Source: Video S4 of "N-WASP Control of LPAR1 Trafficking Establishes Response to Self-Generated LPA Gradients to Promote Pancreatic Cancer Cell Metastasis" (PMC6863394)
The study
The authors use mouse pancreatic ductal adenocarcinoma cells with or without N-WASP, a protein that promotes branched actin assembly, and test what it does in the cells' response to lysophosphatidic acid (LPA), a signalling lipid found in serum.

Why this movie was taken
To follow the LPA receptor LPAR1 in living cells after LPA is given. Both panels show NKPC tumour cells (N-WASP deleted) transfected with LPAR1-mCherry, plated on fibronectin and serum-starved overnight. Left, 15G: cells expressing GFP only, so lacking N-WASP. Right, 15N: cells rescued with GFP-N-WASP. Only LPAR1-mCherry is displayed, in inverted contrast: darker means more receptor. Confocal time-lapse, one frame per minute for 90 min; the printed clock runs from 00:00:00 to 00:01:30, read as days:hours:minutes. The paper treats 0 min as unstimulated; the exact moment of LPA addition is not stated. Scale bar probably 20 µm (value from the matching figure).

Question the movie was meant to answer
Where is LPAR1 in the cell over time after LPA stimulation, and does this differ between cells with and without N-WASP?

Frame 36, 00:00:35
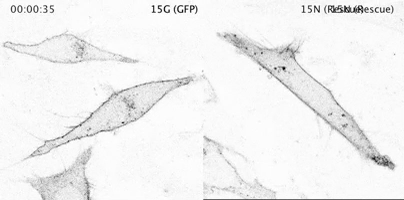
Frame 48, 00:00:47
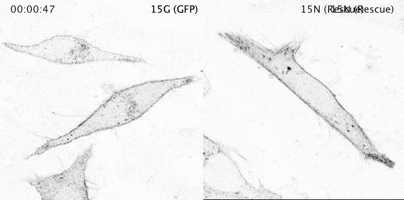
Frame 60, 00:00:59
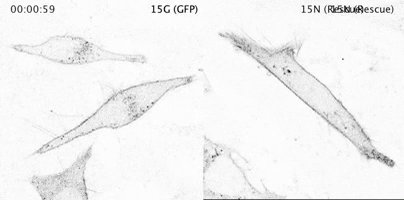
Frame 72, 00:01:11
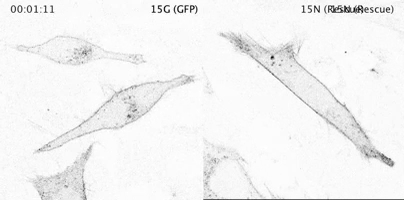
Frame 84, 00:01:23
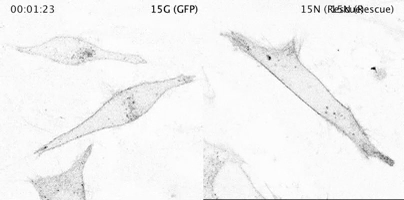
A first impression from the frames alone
The collapsed front remains a long-lived, receptor-dense compartment. Seen: after ruffling stops, the tip stays dense and compact for about 55 min while the rest of the cell fades to roughly half. Bleaching alone should dim it equally. Inference: the tip may be a store of folded membrane or packed vesicles, or a site of continued receptor delivery, which could bias LPA sensing to one end. Greater thickness explains density but not slower fading.

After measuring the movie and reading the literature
Dense cell tip fades with the rest
One end of one cancer cell ruffles, crumples and stays brighter than the cell body for about 55 minutes, but it loses its total receptor signal at least as fast as the rest of that cell while it narrows, so this movie does not show that it stores or is fed receptor.

This rests on one tip of one cell, and the tests that would decide mechanism (membrane dye, z-stack, bleach recovery, surface-only label) were not done.

A migrating cell's end often ruffles, folds back and becomes a thick stub. LPAR1 sits in the plasma membrane, so such a stub looks receptor-rich whether or not receptor is specially kept there. The first reader argued that it must be, because this stub stays dark for 55 minutes while the rest fades to half.

The stub is real. In the rescued cell a broad end throws up loops of ruffle in frames 17-30 and settles into a narrow, granular process that lasts to frame 91, unsaturated and several times brighter per pixel than the body.

The slower loss is not. Total signal in a box holding the stub drops to 0.62 between frames 36 and 91; the rest of the cell drops to 0.66. Moving the box and background 300 ways, the stub never gains on the rest. The test could see the effect: artificial stubs that faded less were recovered, and a large endosome did not fade.

The reader's impression has a cause. The stub narrows from 5.2 to 3.4 um, so its peak brightness drops only to 0.86 while signal per cross-section drops to 0.60. Its brightest pixels therefore fade more slowly than the rest of the cell (ratio 1.11-1.14), though close to plain membrane and body. The neck behind it also loses less, to 0.86. These leave a little room for retention. 'Half' is also measured from frame 1: the cell was at 0.57 by frame 36.

What changed came earlier. In ~25 minutes the ruffling end kept its total while the rest dimmed; its share rose from 0.16 to 0.22, then held. Membrane was then moving through the focal plane, so receptor delivery and folded membrane cannot be separated. The opposite end began as a dense ruffle and did not last. None of four other movies shows LPAR1.

The paper shows this cell in Figure 3A, stub included, but zooms on a straight edge and cytosol. Figures 4 and S4 and the imaging method add nothing on the stub. The nearest opened paper, on another chemotactic receptor, finds that apparent front enrichment is extra ruffled membrane with a constant receptor-to-dye ratio.

Conclusion: a dense process that narrows and fades with its cell. Folding is inferred. Selective retention or delivery after frame 36 is not supported.

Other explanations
1. Packed vesicles trapped in the tip. For: granular texture; a vesicle cluster at the neck in frames 1-17 is later indistinct from the tip; brightest pixels fade slowest. Against: no marker; a large endosome does not fade (1.00) while the tip does. About 0.25 as the main contributor to density.
2. Continued targeted delivery or recycling to the tip after frame 36. Predicts slower total loss. Against: tip/rest falls to 0.89 in jittered boxes; share beyond 200 px falls from 0.108 to 0.085. For: neck segment to 0.86 only. Delivery balanced by local removal cannot be excluded. About 0.07.
3. Receptor redistribution to the tip during frames 1-25. For: terminal share rises by 40% (0.159 to 0.223). Against: absolute signal beyond 175 px is flat (0.97 at frame 24), and ruffling moves membrane through the focal plane. About 0.15.
4. Focus or tilt. One plane, not testable; could contribute to the early rise. About 0.2.
5. Display artefact. No clipped tip pixels at frames 1, 36, 91; background steady at ~5.5. Unlikely, but unknown contrast or gamma would affect absolute rates.

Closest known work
Nearest: PMC2855346 (passages opened): GPCR alpha2A-AR-YFP/CFP with DiD membrane dye in THP-1 cells. The receptor/dye ratio stays uniform, and apparent front excess is attributed to membrane gathered by ruffling and lamellipodia. Same: a GPCR looks denser where membrane ruffles. Differs: monocytic cells, minutes rather than ~1 h, dye control present. Left as new: only a one-cell early share rise, unexplained without a dye.
PMC3355119 (passages opened): CCR2 internalizes with CCL2, recycling inferred, receptor thought uniform. Differs: ligand tracked, no collapsed tip.
PMC6863394, source paper (passages opened): same cell and overall decline, no tip analysis found.
PMC2830936 (abstract only): R-Ras in ruffles and endocytosed from them.
PMC7171199 (abstract only): ORAI1 enriched at the leading edge.

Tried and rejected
Moving 20-px end mask: mean 81 to 66, but selects bright pixels. Its threshold-based edge mean (43.5 to 39.2) is biased as faint edge drops out; replaced by profile peaks. First membrane line missed the edge (half-life 25 min); redrawn. Fixed-threshold area as evidence of shrinkage: confounded with fading; replaced by half-maximum widths. Area above half of the tip's own p98 changed less steadily (71 to 58 sq um), and the long second moment rose slightly (5.3 to 5.8 um), so the process narrows rather than shortens. 15G upper-right tip ROI: contradictory values, not used. 15G lower-left tip box 0.52: a moving tail, not a matched control. 15N neighbour 1.06 and lower 15G cell 0.83 fade less than the main cell; the neighbour changes shape, neither has a matched tip.

